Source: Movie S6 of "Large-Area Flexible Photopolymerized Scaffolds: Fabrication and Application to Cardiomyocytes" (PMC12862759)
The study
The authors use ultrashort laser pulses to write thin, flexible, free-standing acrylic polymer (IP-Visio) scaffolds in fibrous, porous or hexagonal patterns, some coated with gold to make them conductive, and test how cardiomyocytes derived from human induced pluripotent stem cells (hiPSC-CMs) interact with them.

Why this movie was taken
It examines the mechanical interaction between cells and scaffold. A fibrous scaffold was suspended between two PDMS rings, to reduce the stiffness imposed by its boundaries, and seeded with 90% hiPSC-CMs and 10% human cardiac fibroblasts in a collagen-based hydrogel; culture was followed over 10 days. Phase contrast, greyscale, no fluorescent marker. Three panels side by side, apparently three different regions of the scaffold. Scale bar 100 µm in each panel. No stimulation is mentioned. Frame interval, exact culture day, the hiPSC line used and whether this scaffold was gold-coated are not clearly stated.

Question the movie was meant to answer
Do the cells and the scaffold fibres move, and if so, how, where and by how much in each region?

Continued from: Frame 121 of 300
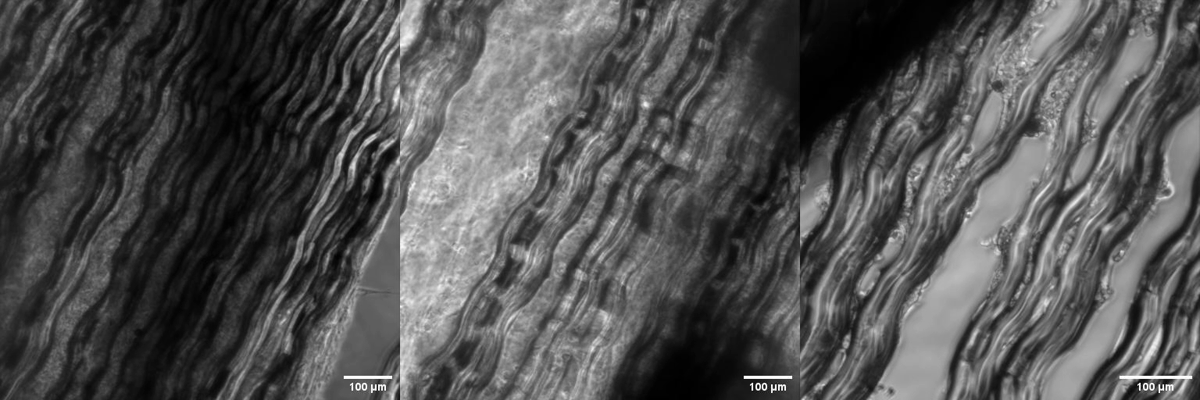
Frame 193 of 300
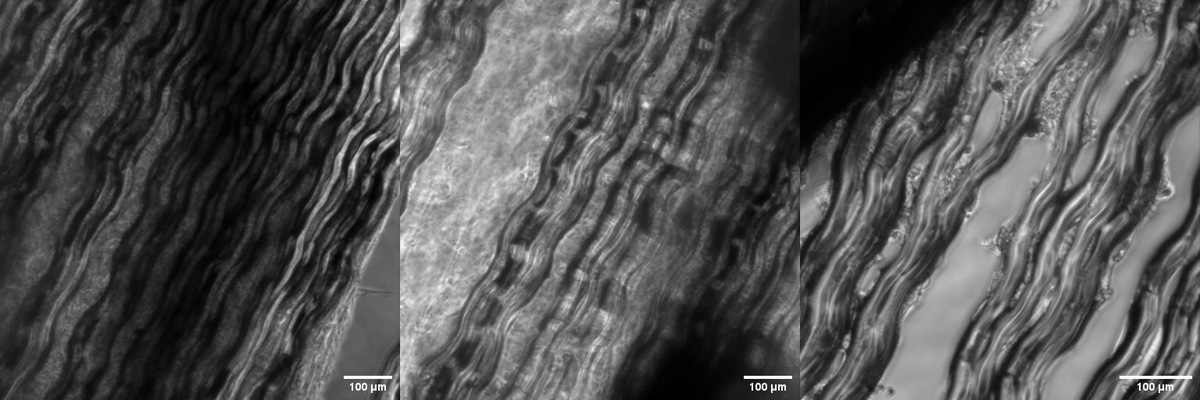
The tissue goes on beating in every region. The left bundle contracts near frames 128, 155 and 187, and the middle bundle near 128, 159 and 188, at the same strokes of about 2 and 3.3 µm. The right-hand clumps contract near 124, 149 and 174 and are starting again by frame 193. The middle and right rhythms are steady; the left varies more, with one interval of only 27 frames. Every beat returns the fibres to the same resting line, so there is no visible creep, detachment or gel compaction.

The broad sheet beats about half as often, pulling away from the bundle near frames 133 and 186. Its two ends, about 12 and then 6 frames apart in their earlier contractions, now move within a frame or two of each other. The two groups may be entraining through gap junctions, though two slightly different rates drifting into step would look alike. When a sheet beat falls close to a bundle beat, near frame 186, the sheet's two opposing pulls simply overlap, and the bundle's stroke does not visibly change.

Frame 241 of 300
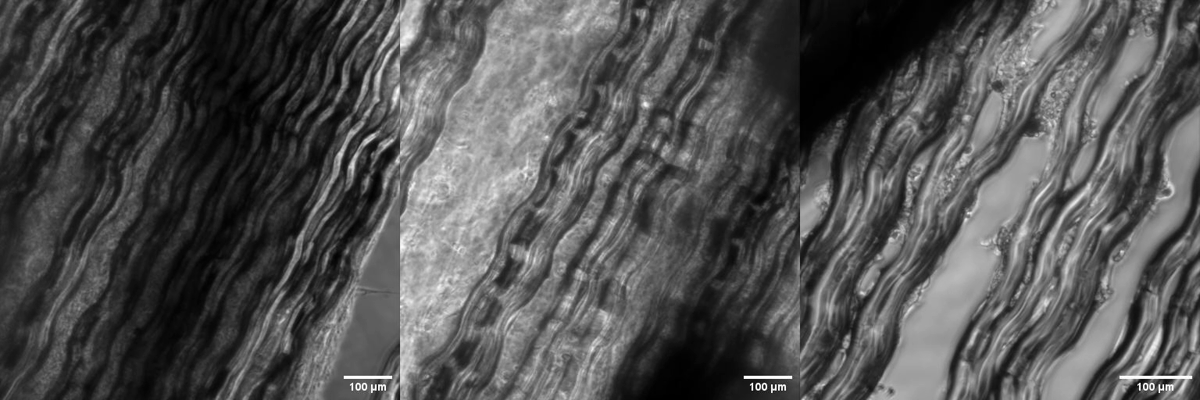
The tissue keeps beating, but the left region changes its timing. Its bundle contracts near frame 208, only 21 frames after the last beat, instead of about 30, and again near 241, after a normal-length gap. The early beat has nearly the same stroke, so the cells had probably recovered their calcium stores by then. It may be a premature discharge or a beat driven by a different pacemaker.

The middle bundle beats once, near frame 219, 31 frames after the last, and the right-hand clumps near 198 and 221, with another contraction under way at 241. The sheet pulls away from the bundle by about a micrometre near frame 239, its ends still together, about 53 frames after its last contraction. The bundle is at rest then and hardly follows. The sheet is therefore a source of force, but little of it passes to the scaffold fibres beside it.

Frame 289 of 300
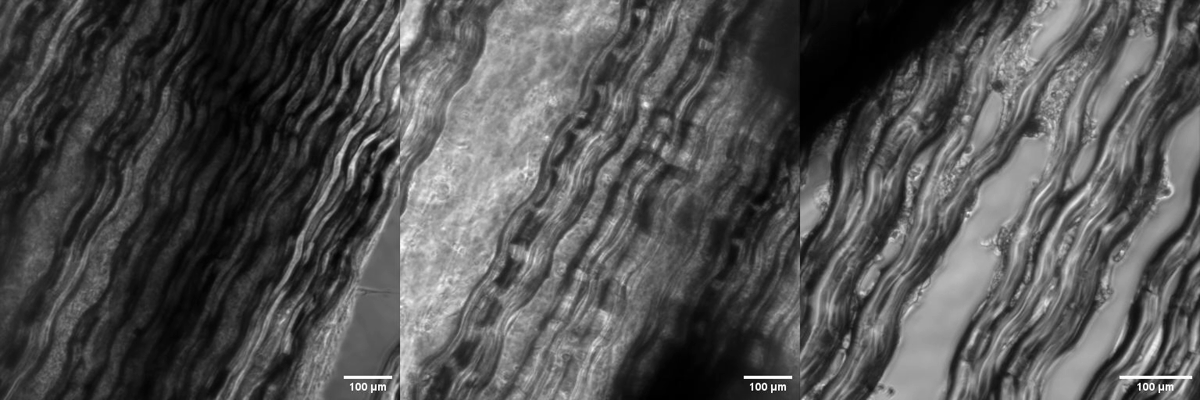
The tissue beats on with two changes in rhythm. The left bundle relaxes from its contraction near frame 241 and then contracts near 263 and 286, two intervals of about 23 frames, so it has moved to a faster, though irregular, pace. It is halfway back at frame 289. The right-hand clumps contract near 244 and then not until 282, a pause of about 38 frames after a long run at 23–25. A pacemaker that briefly fired late or failed to capture the clumps could cause this, but no electrical signal reports it.

The middle bundle stays regular, beating near frames 250 and 282 and recoiling fully each time. At frame 289 the bundle is at rest while the broad sheet is close to the peak of its own pull away from it, about 51 frames after its last. Strokes stay the same size even where intervals change, and the resting lines are kept, so the fibres and gel show no fatigue or slackening.

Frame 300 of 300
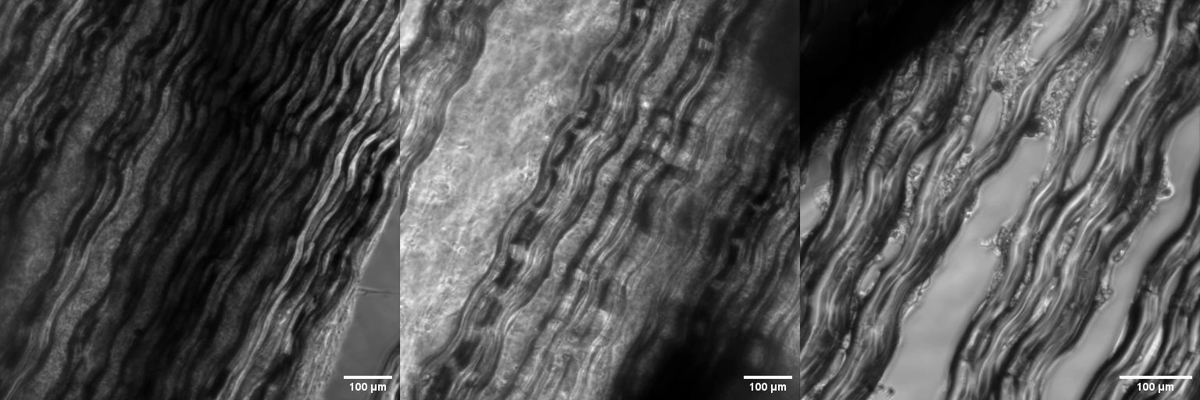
The tissue ends the movie mostly relaxing. The left bundle gives back the last micrometre of its contraction and is at rest by frame 300. This is recoil, and the bright edge fibre returns together with the inner fibres. In the middle region, the broad sheet peaks in its slow pull near frame 290 and springs back by about frame 298, while the neighbouring bundle stays at rest.

In the right region, the rounded edge cell and the granular clumps are just starting another contraction in the last frames, so the long pause has not ended their beating. Across the movie, cells visibly beat and move the scaffold in all three regions, but each region, and the sheet within the middle one, keeps its own rhythm. Fibres end on nearly the same resting lines, so cell force has bent the scaffold elastically without lasting change.

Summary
The tissue beats spontaneously in all three regions and visibly bends its scaffold. In the middle region, the fibre bundle contracts ten times, near frames 6, 36, 66, 97, 128, 159, 188, 219, 250 and 282, swinging sideways toward the thick dark tissue. The left bundle contracts eleven times and moves away from its free edge, edge fibre included. In the right region, granular clumps contract twelve times and deform within themselves, while the fibres follow only slightly. Each beat is a quick pull and recoil, 8–10 frames long, probably calcium-driven cardiomyocyte shortening followed by elastic return of fibres and gel. The broad sheet in the middle region also contracts, about half as often as its neighbouring bundle and in the opposite direction. Between beats everything is still. The fibres end on nearly their first resting lines, without visible compaction or detachment.

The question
Yes, cells and fibres move in every region. The middle bundle moves most: about 2.5 µm beside the sheet and 3.7 µm near the dark tissue, across the fibres, every 29–32 frames. The left bundle moves about 2 µm, also across the fibres, every 27–32 frames at first, then at mixed intervals of 21–33. In the right region, parts of clumps move up to about 1.8 µm in differing directions, but the fibres only 0.2–0.5 µm, every 23–25 frames apart from one 38-frame pause. The sheet moves about 1 µm away from the bundle every 49–55 frames. Best frames are 5 against 16 for all regions, 36 for the middle bundle and 239 for the sheet. The open medium shows no shift, and parts of one region move differently, so stage drift or lamp flicker cannot explain this. Rate in seconds, movement in depth and force are unresolved.

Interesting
First, sheet and bundle beat side by side at different rates and pull in opposite directions, and the bundle's stroke hardly changes. Probably the groups lack gap-junction contact and the gel passes little force. I am confident of the two rhythms, less of the cause. Fibroblasts reduced synchronisation between cardiomyocytes in on-chip assays (cited in PMC8178324), so they may insulate the groups here. Calcium imaging, with connexin-43 and vimentin staining of the same field, would test this.

Second, the two ends of the sheet first contract about 12 frames apart, then 6, then within two frames, staying together afterwards. This looks like entrainment; separate clusters of stem-cell-derived cardiomyocytes synchronised after being attached (PMC8178324). Six contractions are few, so I am only moderately sure. A longer recording, then cutting between the ends, would tell it from chance drift.

Third, stroke depends on how cells hold the fibres. Bundles embedded in cells and gel move as units, whereas the right-hand clumps shorten strongly yet hardly bend slack fibres beside open gaps, probably because they are weakly anchored or pull against each other. This is tentative because depth is hidden. Tracked beads and fibres of known stiffness would turn displacement into force.

